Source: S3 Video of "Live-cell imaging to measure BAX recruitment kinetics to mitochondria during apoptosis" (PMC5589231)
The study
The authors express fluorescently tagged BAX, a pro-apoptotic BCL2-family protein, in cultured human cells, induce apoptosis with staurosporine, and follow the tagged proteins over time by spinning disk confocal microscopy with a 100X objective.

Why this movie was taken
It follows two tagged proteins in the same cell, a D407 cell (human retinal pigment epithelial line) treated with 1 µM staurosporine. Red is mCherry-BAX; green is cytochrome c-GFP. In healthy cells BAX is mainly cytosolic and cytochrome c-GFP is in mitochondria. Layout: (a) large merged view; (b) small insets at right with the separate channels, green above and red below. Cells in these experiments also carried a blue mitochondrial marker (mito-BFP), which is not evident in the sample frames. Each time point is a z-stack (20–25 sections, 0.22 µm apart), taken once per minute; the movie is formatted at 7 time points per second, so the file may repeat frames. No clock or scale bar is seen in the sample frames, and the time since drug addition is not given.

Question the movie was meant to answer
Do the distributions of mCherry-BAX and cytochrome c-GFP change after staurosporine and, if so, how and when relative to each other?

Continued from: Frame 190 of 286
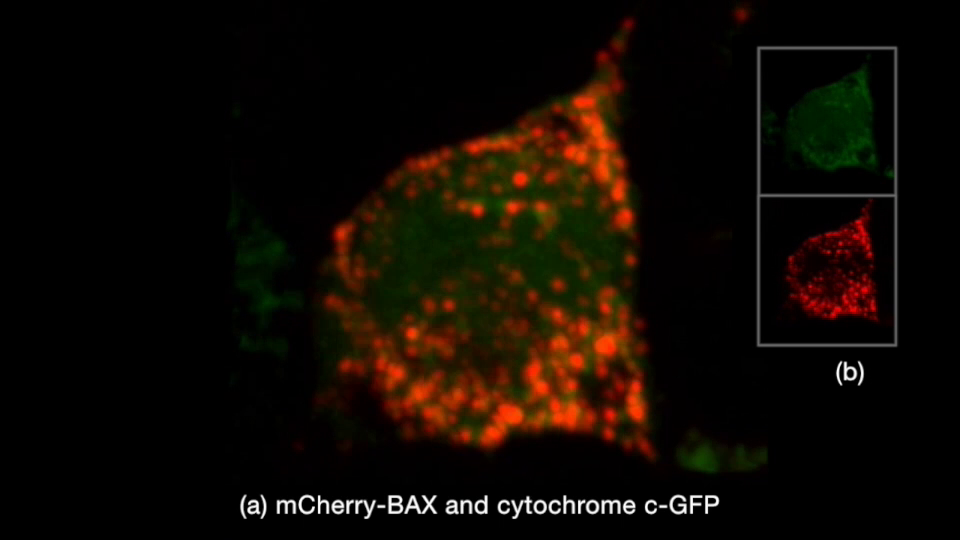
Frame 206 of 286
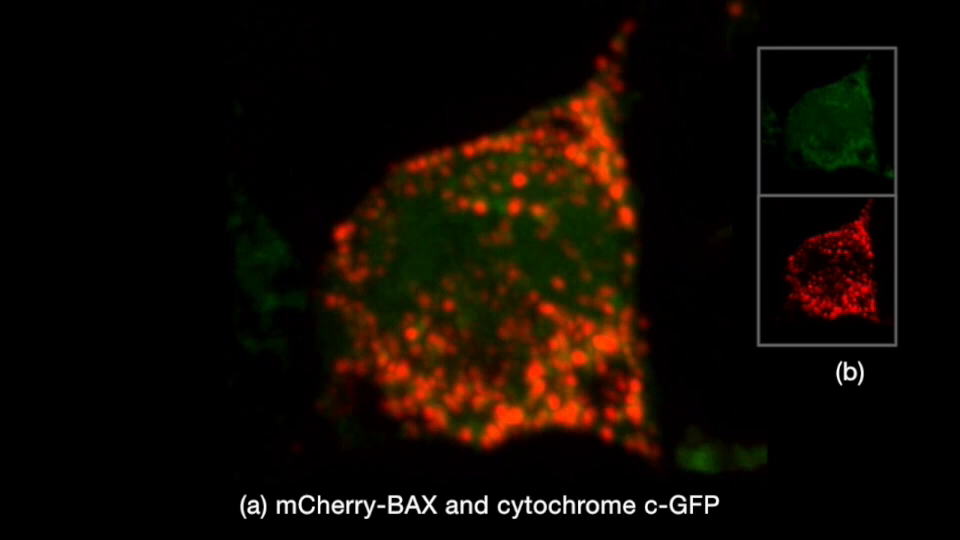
The cell's BAX clusters are still growing, but slowly: over probably about three more minutes, the whole-cell mCherry-BAX signal rises only about 5% and the number of distinct puncta levels off near 160. New sites have therefore almost stopped appearing, while existing clusters still draw in the last recruitable BAX. The brightest clusters are near the top of the display range, which may hide some of their growth. The three foci on the long thread keep their places, with the thin cytochrome c-GFP line still visible between the first two, as expected for assemblies held on one outer membrane.

Movement is mainly local. Beside the nucleus, on the flank side of the lower mass, foci draw into a short streak about midway through and stay that way. They could be clusters lined up along one mitochondrion, or a mitochondrion shifting or tilting into view. The nearby large compact body broadens and becomes irregular, which favours crowded neighbouring clusters over the fusion considered in the last note.

Cytochrome c-GFP stays diffuse, including over the probable nucleus. The cell remains spread, so no caspase-driven collapse is visible yet.

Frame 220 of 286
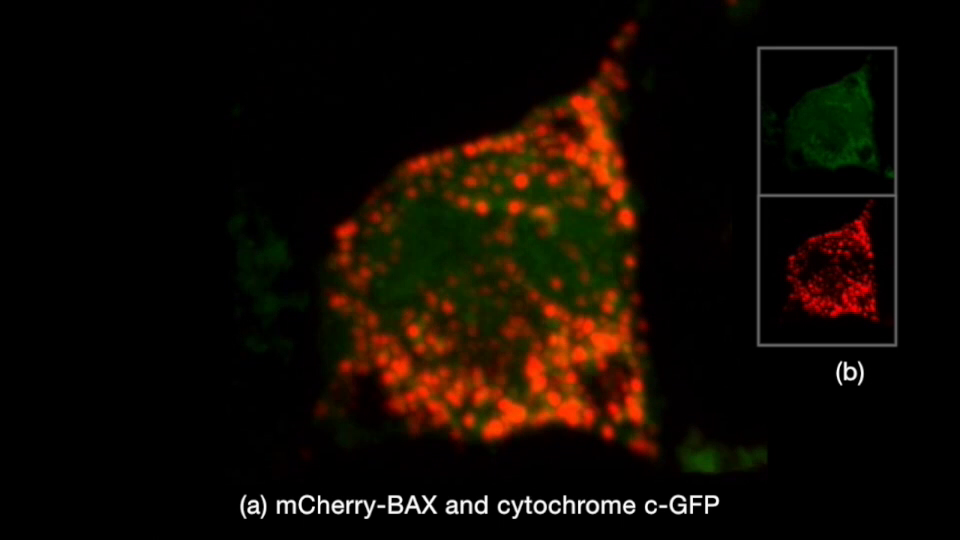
The cell's BAX clusters approach their final state over probably about three more minutes. The mCherry-BAX puncta keep nearly the same number, brighten a little further and mostly shift slightly, as expected if little recruitable soluble BAX remains. The first two foci on the long thread hold their spacing. The far-end focus softens into a small hook that overlaps weak cytochrome c-GFP, probably the tubule's end bending or tilting again. Near the lower margin, the crowded clump loosens into more distinct foci, which fits neighbouring clusters better than a fused body.

Cytochrome c-GFP stays diffuse and works as a cytosol marker. It is excluded from rounded spaces near the lower corner and at the process base, and a mere gap between mitochondria should fill with it. If the lower-corner space is the one seen earlier, a vacuole becomes more likely than the passing gap favoured at frame 100, although a thin or uplifted part of the cell could look similar.

The lower margin begins to edge inward while the foci inside stay in place, so this is early retraction rather than drift. A small, faint cytochrome c-GFP bulge on the flank below the process could be a tiny bleb or a ruffle; there are no large blebs.

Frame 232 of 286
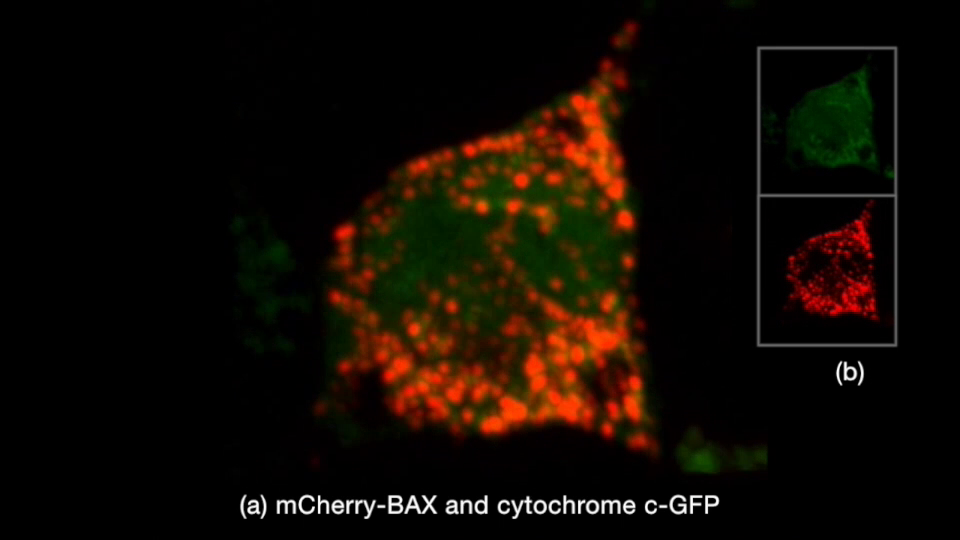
The cell's BAX clusters are essentially at their plateau over probably two to three more minutes, gaining only about 1% in whole-cell mCherry-BAX, with no new round of release. The clearest change among them is beside the nucleus, on the flank side of the lower mass, where a rounded focus gives way about midway to a slanted streak that lasts to the end. A similar streak appeared around frame 206, so the same mitochondrion may be tilting in and out of view, which fits better than clusters repeatedly assembling and dispersing.

A faint row of foci now reads more continuously from this streak across the probable nuclear area toward the long thread. It may mark BAX along a mitochondrion lying over the nucleus or in a fold of it.

The thread's first two foci and the thin cytochrome c-GFP line between them hold. The rounded spaces near the lower corner and at the process base still exclude the diffuse cytochrome c-GFP, modestly supporting vacuoles.

The cell is now retracting: its lower margin and the flank opposite the process draw inward, and its footprint falls by about 3%. Lost adhesion or lost volume could explain this; large blebs do not form.

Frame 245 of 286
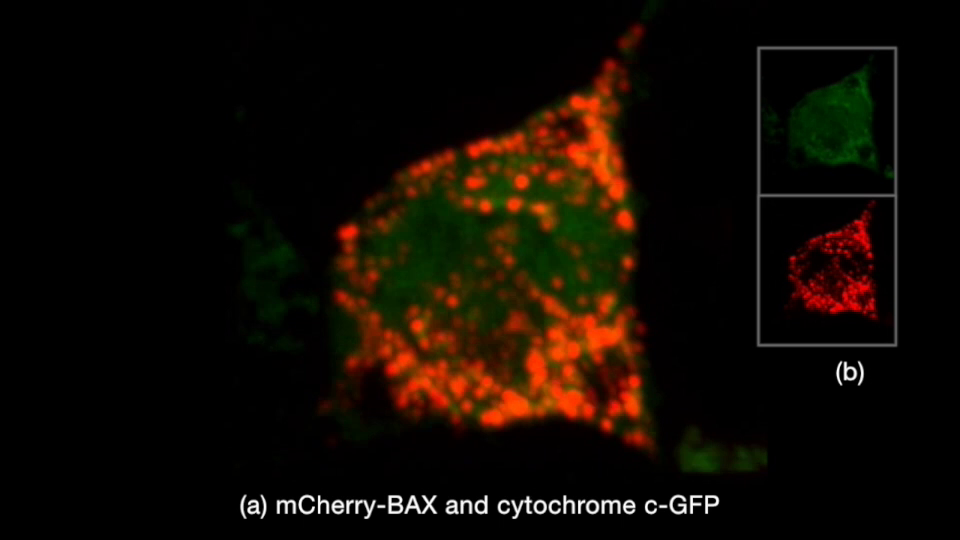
The cell's BAX clusters are at their plateau over probably about four more minutes, roughly half an hour after the main cytochrome c release. The mCherry-BAX streak beside the nucleus keeps its place and slant, so its mitochondrion has probably settled into view. The row of foci crossing the nuclear area reads as separate dots again, which weakens its interpretation as one continuous mitochondrion. Above the long thread, two neighbouring foci draw into one elongated spot, through crowding or coalescence. The thread's own foci hold.

The cell keeps retracting: its lower margin and the flank opposite the process move in, taking another 4% or so off its footprint. Diffuse cytochrome c-GFP becomes slightly brighter in the probable nucleus and cytosol, as would happen if the same protein occupied a smaller volume, though slow nuclear filling could contribute. This shows neither mitochondrial recapture nor leakage. Shrinkage through ion loss is known in staurosporine-treated cells (PMC3901126), but volume is not measured here.

The lack of large blebs needs care: blebbing depends on ROCK-driven myosin contraction, and staurosporine can inhibit ROCK and myosin light-chain kinase. Caspases could therefore already be active without them.

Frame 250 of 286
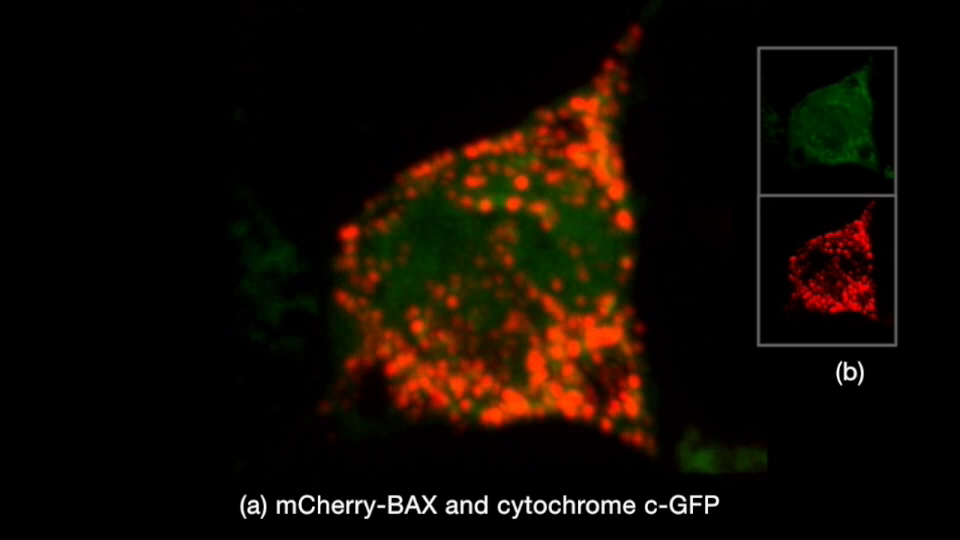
The cell changes little over what is probably about one minute, and its BAX clusters stay at their plateau. During release, a similar step was enough to empty most mitochondria of cytochrome c. Now the mCherry-BAX foci on the long thread, the elongated spot above it and the streak beside the nucleus all hold their place and brightness. This fits stable membrane-bound assemblies with little net recruitment, although BAX molecules could still be exchanging unseen.

Cytochrome c-GFP stays diffuse, apart from the thin line between two of the thread's foci, and shows no further loss from the cell. The footprint shrinks by well under 1%, as expected from a slow retraction sampled over a single step.

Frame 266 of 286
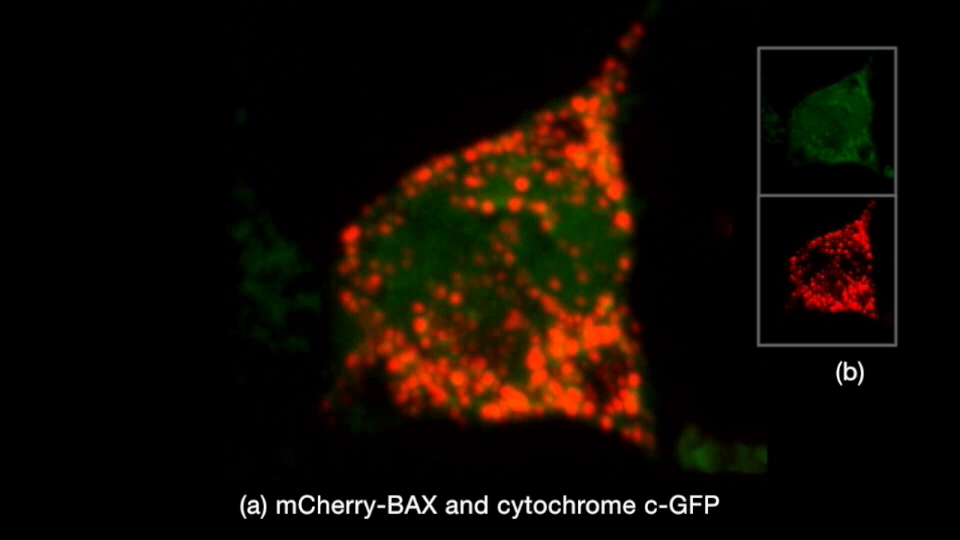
The cell's BAX clusters remain at their plateau over probably about three more minutes, while the mitochondria carrying them still shift slightly. The mCherry-BAX streak beside the nucleus changes about midway from a short, thick bar to a thinner, longer beaded line that reaches the lower mass and stays that way. Its beads fit several BAX clusters spaced along one mitochondrion turning flatter into view, although separate neighbours falling into line could look the same. It had therefore not fully settled, as the note at frame 245 suggested. The large compact body on the nearby flank also loosens at its edges, again favouring crowded clusters over a fused one.

The long thread's foci hold their spacing with the thin cytochrome c-GFP line between them, so the cytochrome c left there is still retained. Elsewhere it stays diffuse at an almost steady level, so there is no visible leak.

The cell's footprint falls by another 3% or so as the lower margin keeps retracting from its earlier line, while the foci inside stay put. It draws in gradually rather than collapsing. With kinases inhibited, the lack of large blebs does not rule out active caspases.

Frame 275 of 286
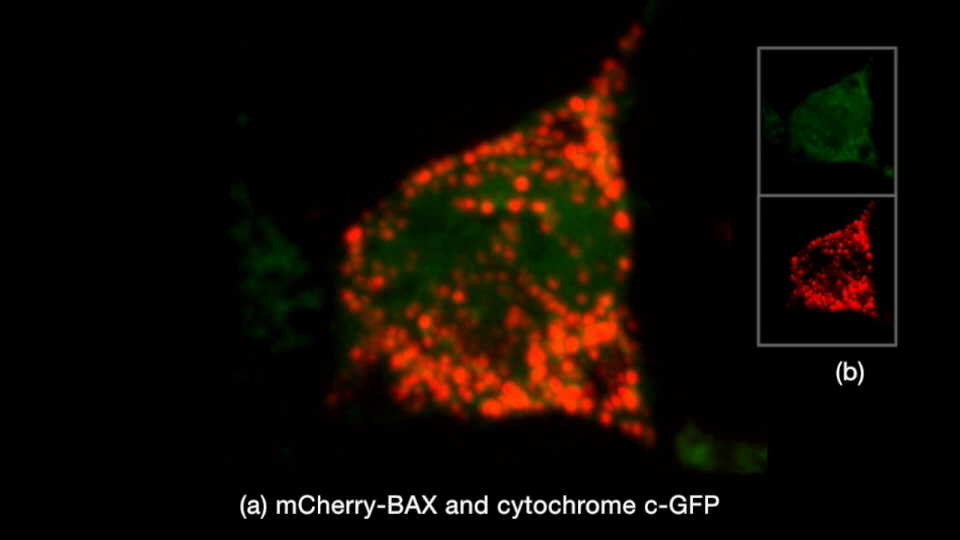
The cell's BAX clusters stay close to their plateau over probably two to three more minutes, and the main change among them is again in how their mitochondria lie. On the long thread, the far-end mCherry-BAX focus turns from an elongated hook into a compact, brighter spot about midway and stays that way. It softened and sharpened before, so the tubule's end is probably tilting back into view; BAX gathering locally is less likely while its neighbours neither brighten nor fade. The beaded streak beside the nucleus keeps its line into the lower mass, supporting several clusters spaced along one mitochondrion.

The cell loses another 4% or so of its footprint as the lower margin and the flank opposite the process retract; interior foci do not move with them, so drift is not the cause. Diffuse cytochrome c-GFP also dims by about a tenth in both cytosol and probable nucleus, while the neighbour does not. A small leak is possible, but mCherry-BAX dips slightly too, so a change in cell height or focus is as likely. No large blebs form.

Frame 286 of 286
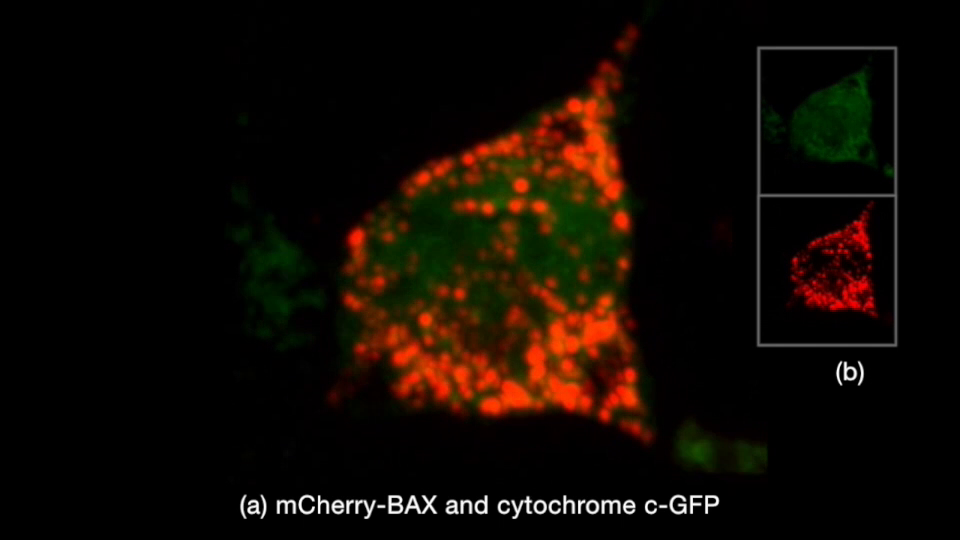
The cell ends the movie with its BAX clusters intact: over probably about two more minutes, they neither grow nor disperse. The long thread's foci hold their spacing, and the thin cytochrome c-GFP line still joins two of them. Elsewhere, cytochrome c-GFP stays diffuse, without recapture, and its slight dimming has stopped, which argues against a large open leak. The neighbour beside the flank keeps its granular signal, so permeabilisation remains specific to this cell.

The lower margin and the flank opposite the process retract slightly again, leaving the cell's footprint about 15% smaller than at frame 206. Interior clusters barely moved over that time, so this is real retraction; only small faint bulges appear at the edge, not large blebs.

Taken together, release starts in part of the mitochondrial population, then spreads to nearly all within a minute or two. Visible BAX recruitment overlaps this, continues for about 25 to 30 minutes and leaves large clusters that persist. Probably small oligomers of tagged or untagged BAX, or of BAK, open the outer membrane, and large clusters are a later product rather than a requirement for release.

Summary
Healthy cells keep cytochrome c behind the outer mitochondrial membrane and BAX mostly soluble. In other work, activated BAX oligomerises in that membrane and opens it. The file holds 67 time points, each repeated four or five times, so it spans about 66 minutes.

For about the first 24 minutes (frames 1–104), this cell's mitochondria move and remodel but retain cytochrome c-GFP, while mCherry-BAX stays diffuse. Release starts unevenly at frame 108 and empties most mitochondria one time point later (frame 113). Cytochrome c-GFP fills the cytosol at once but enters the probable nucleus slowly, nearly matching the cytosol only around frame 160, some 11 minutes later.

BAX does the opposite: the soluble and probable nuclear pools drain as it outlines mitochondria, turns granular and forms puncta. Their number levels off near 160 at about frame 200, but they keep gaining BAX until about frame 233, 28 minutes after the main release, then persist. Neighbouring cells keep granular cytochrome c-GFP. From about frame 206 the lower margin and one flank draw in, and the footprint shrinks about 15% by the end, with only small faint bulges and no large blebs.

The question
Yes, both distributions change. Cytochrome c-GFP goes from mitochondrial to diffuse, and mCherry-BAX from diffuse to punctate; frames 86 and 160 show this clearly. The order is answered mostly. Partial release is clear at frame 108, when BAX shows at most a slight local rise and no puncta. At frame 113 release is nearly complete and BAX granules have only begun to form; the whole-cell BAX gain is half complete only about 11 minutes after release began. Large clusters therefore follow release, as in related imaging, where release coincides with the start of recruitment (PMC8141144). Whether the first BAX insertion precedes release is unresolved, because small oligomers and untagged BAX or BAK would be invisible and sampling is once per minute. This is one cell without an untreated control, so staurosporine as the cause rests on the experimental design.

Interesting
1. Release is uneven at frame 108: the flank beside the process loses about half its mitochondrial cytochrome c-GFP, the process base and lower mass a quarter to a third, while other mitochondria keep theirs. Those mitochondria may have a lower threshold, or a trigger may spread from there. I am fairly sure of the unevenness, since earlier steps show nothing like it, but less of a single origin, because smaller patches are scattered elsewhere. Faster volumetric imaging with a matrix marker would test for a wave.

2. A thin cytochrome c-GFP line persists between BAX foci on one thread to the end. It could be cytochrome c trapped in cristae, bound to cardiolipin, or the tag mislocalised. Inner-membrane remodelling affects how much escapes in other cells (PMC12609066). Confidence is moderate. Matrix and outer-membrane markers, photobleaching, and correlative electron tomography could distinguish these.

3. Retraction becomes marked only about 20 minutes after release, while interior clusters stay in place, so drift is excluded. Diffuse cytochrome c-GFP first brightens as the footprint shrinks, which would fit volume loss (PMC3901126), then dims by about a tenth around frames 263–271, through a small leak or a change in height or focus. Lost adhesion is an alternative, and staurosporine's kinase inhibition may suppress blebs. A caspase reporter, a caspase inhibitor, volume measurements and a membrane-integrity dye would test this.

